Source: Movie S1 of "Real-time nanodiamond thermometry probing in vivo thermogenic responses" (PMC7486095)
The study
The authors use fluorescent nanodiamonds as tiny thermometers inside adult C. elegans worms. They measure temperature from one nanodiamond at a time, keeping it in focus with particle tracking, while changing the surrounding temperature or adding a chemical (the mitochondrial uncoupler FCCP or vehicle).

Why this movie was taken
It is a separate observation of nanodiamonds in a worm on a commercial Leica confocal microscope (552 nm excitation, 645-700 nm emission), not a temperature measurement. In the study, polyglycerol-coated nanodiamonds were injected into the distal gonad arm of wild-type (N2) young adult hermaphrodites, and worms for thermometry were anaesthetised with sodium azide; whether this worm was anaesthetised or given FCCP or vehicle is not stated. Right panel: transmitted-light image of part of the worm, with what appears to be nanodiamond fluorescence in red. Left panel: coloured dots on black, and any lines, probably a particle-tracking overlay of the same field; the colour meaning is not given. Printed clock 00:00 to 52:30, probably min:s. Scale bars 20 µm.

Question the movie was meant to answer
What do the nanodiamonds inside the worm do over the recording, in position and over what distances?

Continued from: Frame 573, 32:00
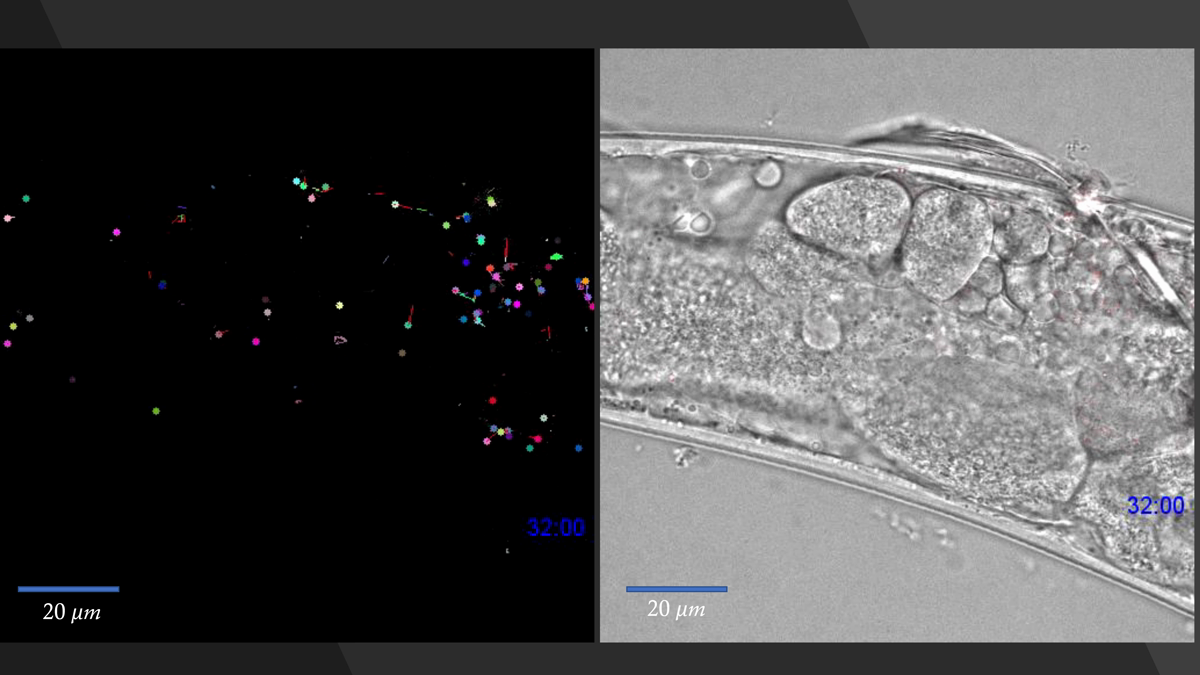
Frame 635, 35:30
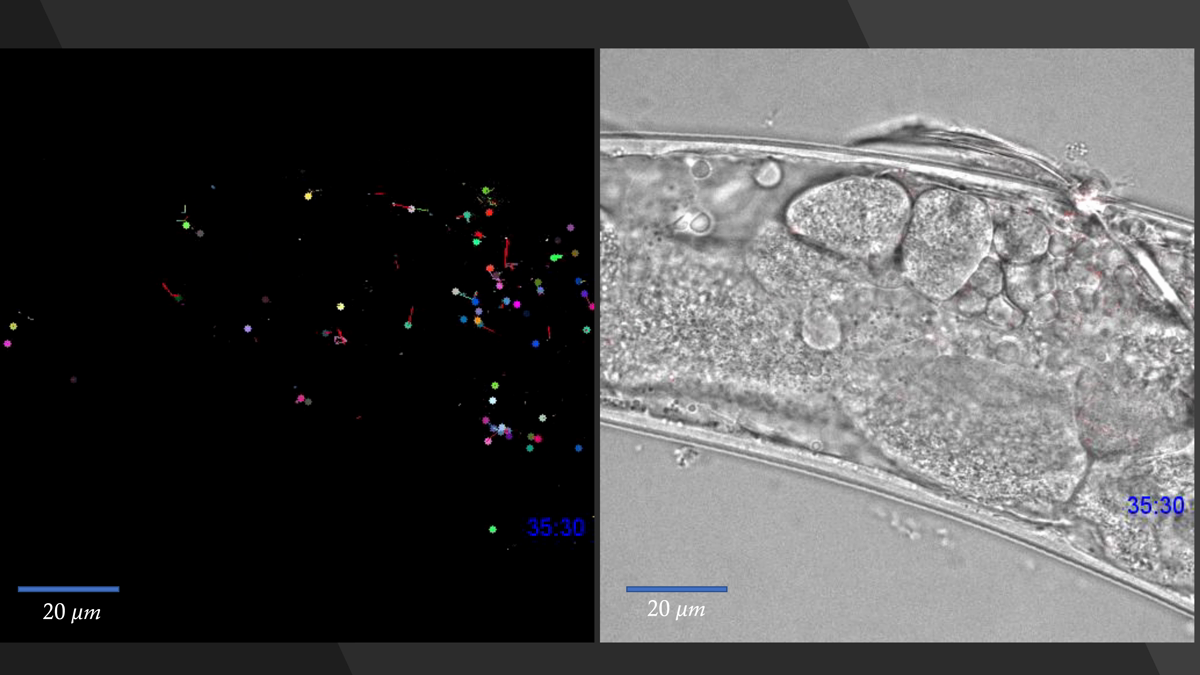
The tissue still cages the nanodiamonds, and several holding sites outlast the tracker's identity for any one particle. At the edge of the deeper rounded compartment, a site marked at 32:00 loses its marker, then regains one under a new identity by 33:30 and keeps it to 35:30. This fits a held particle being detected again. In the granular tissue, two markers barely shift all interval, and a fainter one beside an old trace, held since 28:00, also stays fixed.

Two short moves stand out. One granular-tissue particle rests at 33:00-33:30, then appears to step about 2 µm into the old knot by 34:00, as a vesicle slipping between neighbouring pockets might. Beside the small rounded bodies under the cuticle, a marker holds to 33:30, then one sits about 3.5 µm away at 35:30. That lies along an existing line, so hopping or linking remains possible.

The tissue outlines are unchanged, giving no sign of bulk flow, ovulation or cleavage.

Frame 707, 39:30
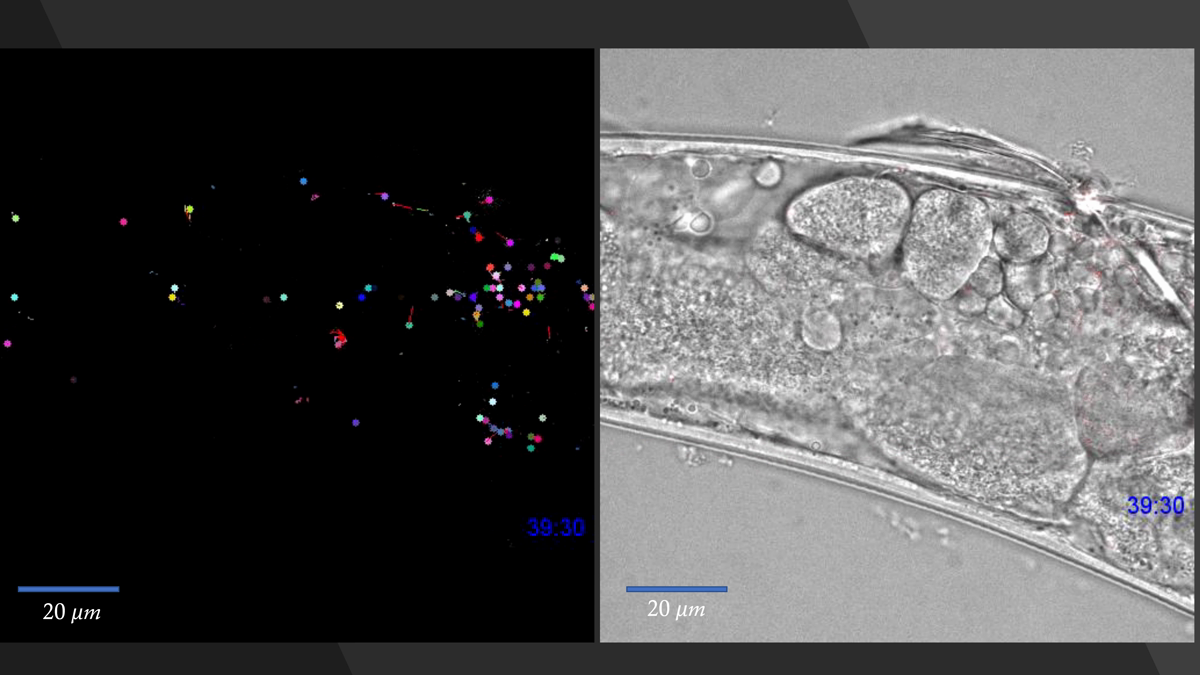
The tissue keeps the nanodiamonds caged. At the edge of the deeper rounded compartment, most markers stay within about half a micrometre for four minutes, while in the granular tissue an isolated particle stays just as fixed. Near the deeper body wall, a site marked at 35:30 is empty, then marked again at the same spot at 37:30, probably a held particle detected intermittently.

In the granular tissue, a marker appears 2-3 µm from the old knot at 37:30 and by 39:30 is back in it, which fits a vesicle moving between neighbouring pockets. Another seems to step about 3 µm between 35:30 and 36:00, but by 36:30 both ends are occupied, so two particles may have been joined.

At 39:30, many new markers form nearly straight rows crossing unrelated tissues, more like scan noise producing false detections than particles arriving. The rounded bodies and body wall show no bulk flow, ovulation or cleavage.

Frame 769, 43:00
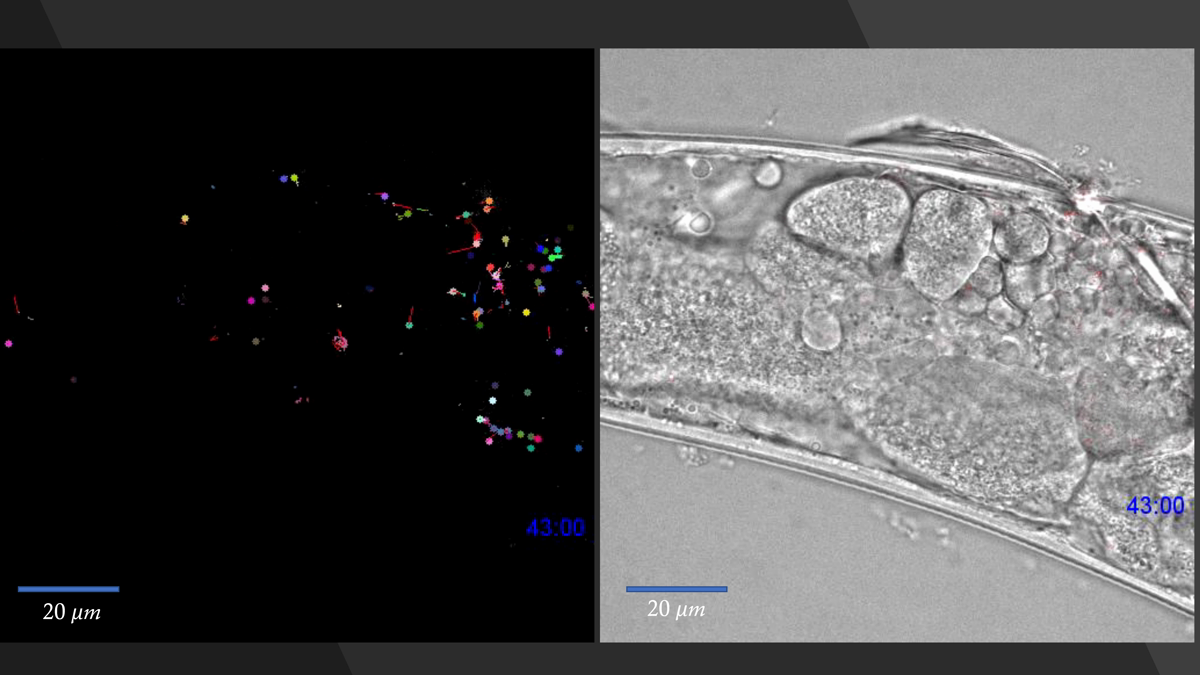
The tissue still holds its nanodiamonds. Around the deeper rounded compartment, most of the arc stays within about half a micrometre. In the granular tissue, the isolated particle at one end of an existing short track does not move. Another site there is held from 40:30 to 41:30, blank at 42:00 and occupied again at the same spot by 43:00, so brief loss of detection still explains it better than travel.

A particle nearby rests from 41:00 to 41:30, shifts about 1 µm by 42:00 and is then lost, plausibly a vesicle nudged within its pocket. Near the largest rounded body's margin, markers wander over a few micrometres without net progress.

The longest new line, about 6 µm beneath the folded structure, appears at 41:30. Both its ends were already occupied at 41:00, so it probably joins two particles. The straight rows seen at 39:30 are gone by 40:30, supporting false detections. The rounded bodies and body wall remain still, with no bulk flow.

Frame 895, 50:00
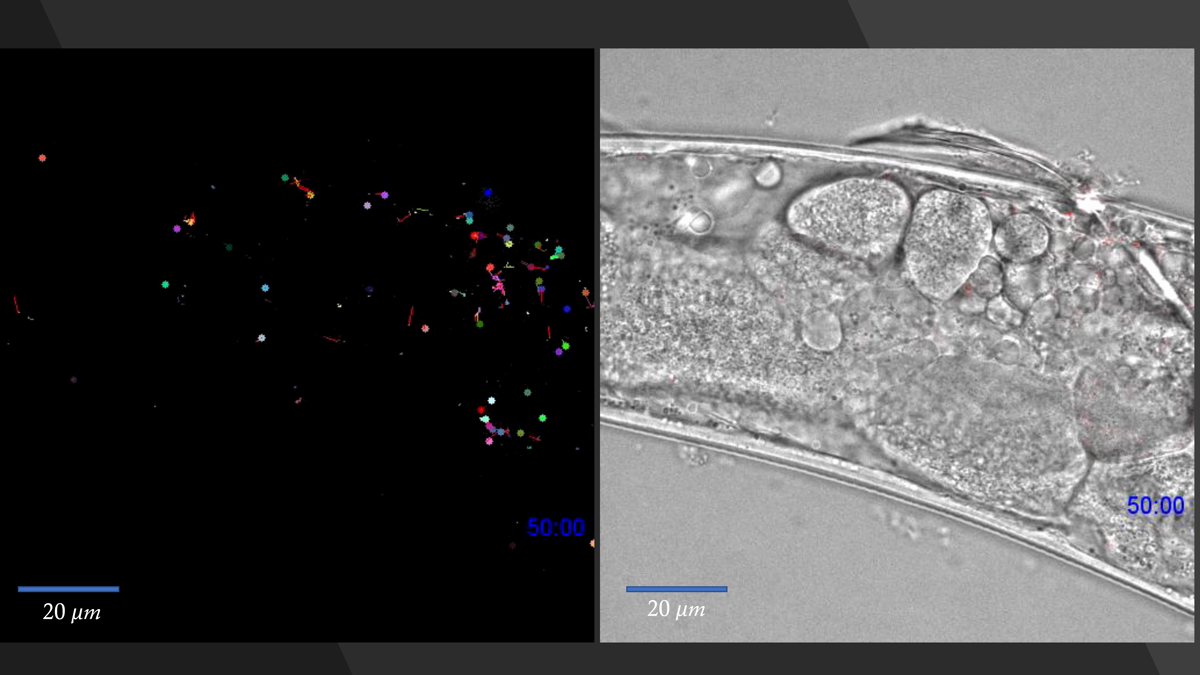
The tissue still holds its nanodiamonds, but two long-lived sites look less settled at the end. In the granular tissue, the track keeps folding into the old knot until 47:30. By 48:30 the knot has gone, yet a new marker sits at the same spot to 49:30, so the tracker probably lost and renamed a particle that stayed caged. By 50:00 a 3 µm line leads from there with no marker on it. The particle nearby, detected intermittently at one fixed spot to 49:30, is also gone, and a differently labelled marker lies about 3 µm away. Vesicles may have hopped, but the granules and small rounded bodies look slightly refocused by 50:00, so focal loss and relinking are at least as likely.

Other sites argue for holding: one is marked to 44:00, empty by 45:00 and occupied at the same spot again by 48:30, and most of the arc stays within half a micrometre. The 4-5 µm line at the largest rounded body's margin joins sites marked together at 44:00. There is no bulk flow.

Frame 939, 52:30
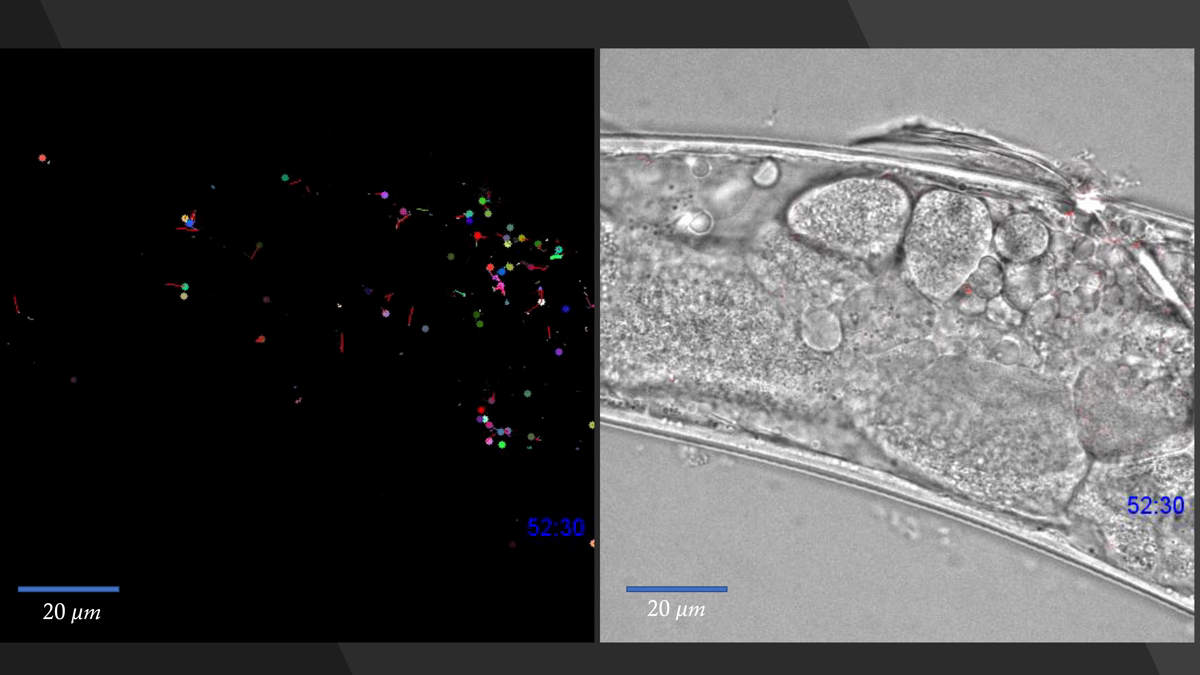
The tissue holds its nanodiamonds to the end, with only short local moves. In the granular tissue, one marker shifts nearly 2 µm between 50:30 and 51:00, rests to 51:30, then shifts another 3 µm by 52:00 and rests again. This fits a vesicle passing between pockets, though the track turns back on itself and relinking is possible. Another steps about 3.5 µm between 51:00 and 51:30, but by 52:00 a second marker sits on its path and by 52:30 only the line remains. A third site is occupied to 50:30, empty at 51:00-51:30 and occupied again at the same spot by 52:00. Beside the largest rounded body, a 3-4 µm line joins sites marked together at 51:00, so it probably links two particles. Most of the arc is unmoved.

After slow shift of the whole field is removed, nearly nine in ten markers that keep one identity for ten minutes end within half a micrometre of where they began. Apparent excursions of 2-4 µm are rare, and few if any are matched by fluorescence leaving one site and appearing at the next. Crowding, vesicles or attachment, with little bulk flow, would explain this; motor transport is unproven. The tissue outlines show no ovulation or cleavage, but the tracks cannot say whether sodium azide, injection or FCCP suppressed movement.

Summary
In a working hermaphrodite gonad, shared cytoplasm streams into growing oocytes (PMC8548275) and can probably carry injected particles with it. Here, the tissue mainly held its nanodiamonds in place. At 00:00 they were sparse in the broad granular tissue but concentrated beneath the folded structure and in an arc just inside the outline of one deeper rounded compartment. By 04:00 many had stayed within about half a micrometre, where freely diffusing particles should have spread. Through 11:00-21:30, a minority of markers made short steps between rests, often between sites that were already occupied. Most of the arc's markers were lost after 13:00 and its fluorescence faded from 15:00; both returned by 28:00. Granule texture across the worm changed and partly recovered over the same period, so the optical plane had probably drifted while the particles stayed. Scan noise produced false markers around 17:30-18:00 and 39:30. At 52:30 much of the arc was still in place. The large compartments and body wall kept their arrangement, apart from a slow whole-field shift of about half a micrometre and these focus changes, and I saw no bulk flow, ovulation or cleavage.

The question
The movie answers this partly. Most nanodiamonds that can be followed stay put: of markers keeping one identity for ten minutes, about 88% end within half a micrometre after the whole-field shift is removed, and about 4% end more than 2 µm away. The arc is in nearly the same place at 00:00, 11:00, 39:30 and 52:30. Apparent excursions cover about 2-4 µm, often as one step followed by rest, but they are weakly supported. About half of resting markers show visible fluorescence in two successive frames, yet at most two of 96 steps longer than about 1.6 µm show light leaving the first site and appearing at the second. Many steps are therefore probably links between separate held particles, as are the 4-6 µm lines joining sites occupied at the same time (21:30, 41:00-41:30). These figures cover only markers the tracker kept. Focus drift, missed detections and 30-second sampling could hide fast movers. The movie cannot distinguish vesicles, crowding or attachment, or show motor transport.

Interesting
1. The deeper rounded compartment keeps its particles in an arc about 1-5 µm inside one side of its outline. They may be held beneath its cortex or in the cytoplasm near it. Retention is fairly certain; whether they are inside this cell, rather than just above or below it, is not. Z-stacks with a membrane marker such as PH-domain GFP would show this.

2. Some markers seem to step 2-4 µm and then rest, especially in the granular tissue. Vesicles may hop between pockets, but my confidence is low because the fluorescence rarely moves with the marker. Imaging several times per second in three dimensions, with endosome or yolk-granule markers, would test it, followed by microtubule disruption if the steps prove real.

3. Neither oocyte advance nor cleavage is visible for 52.5 minutes, although healthy worms ovulate about every 20 minutes from each gonad arm (PMC6473838). The reproductive tract may be stalled by anaesthesia, injection or mounting. I am moderately sure that no such event occurred in this plane, but unsure of the cause or whether these compartments are oocytes or embryos. A histone-GFP strain, comparing uninjected, injected and azide-treated worms, then recovering them, would test it.

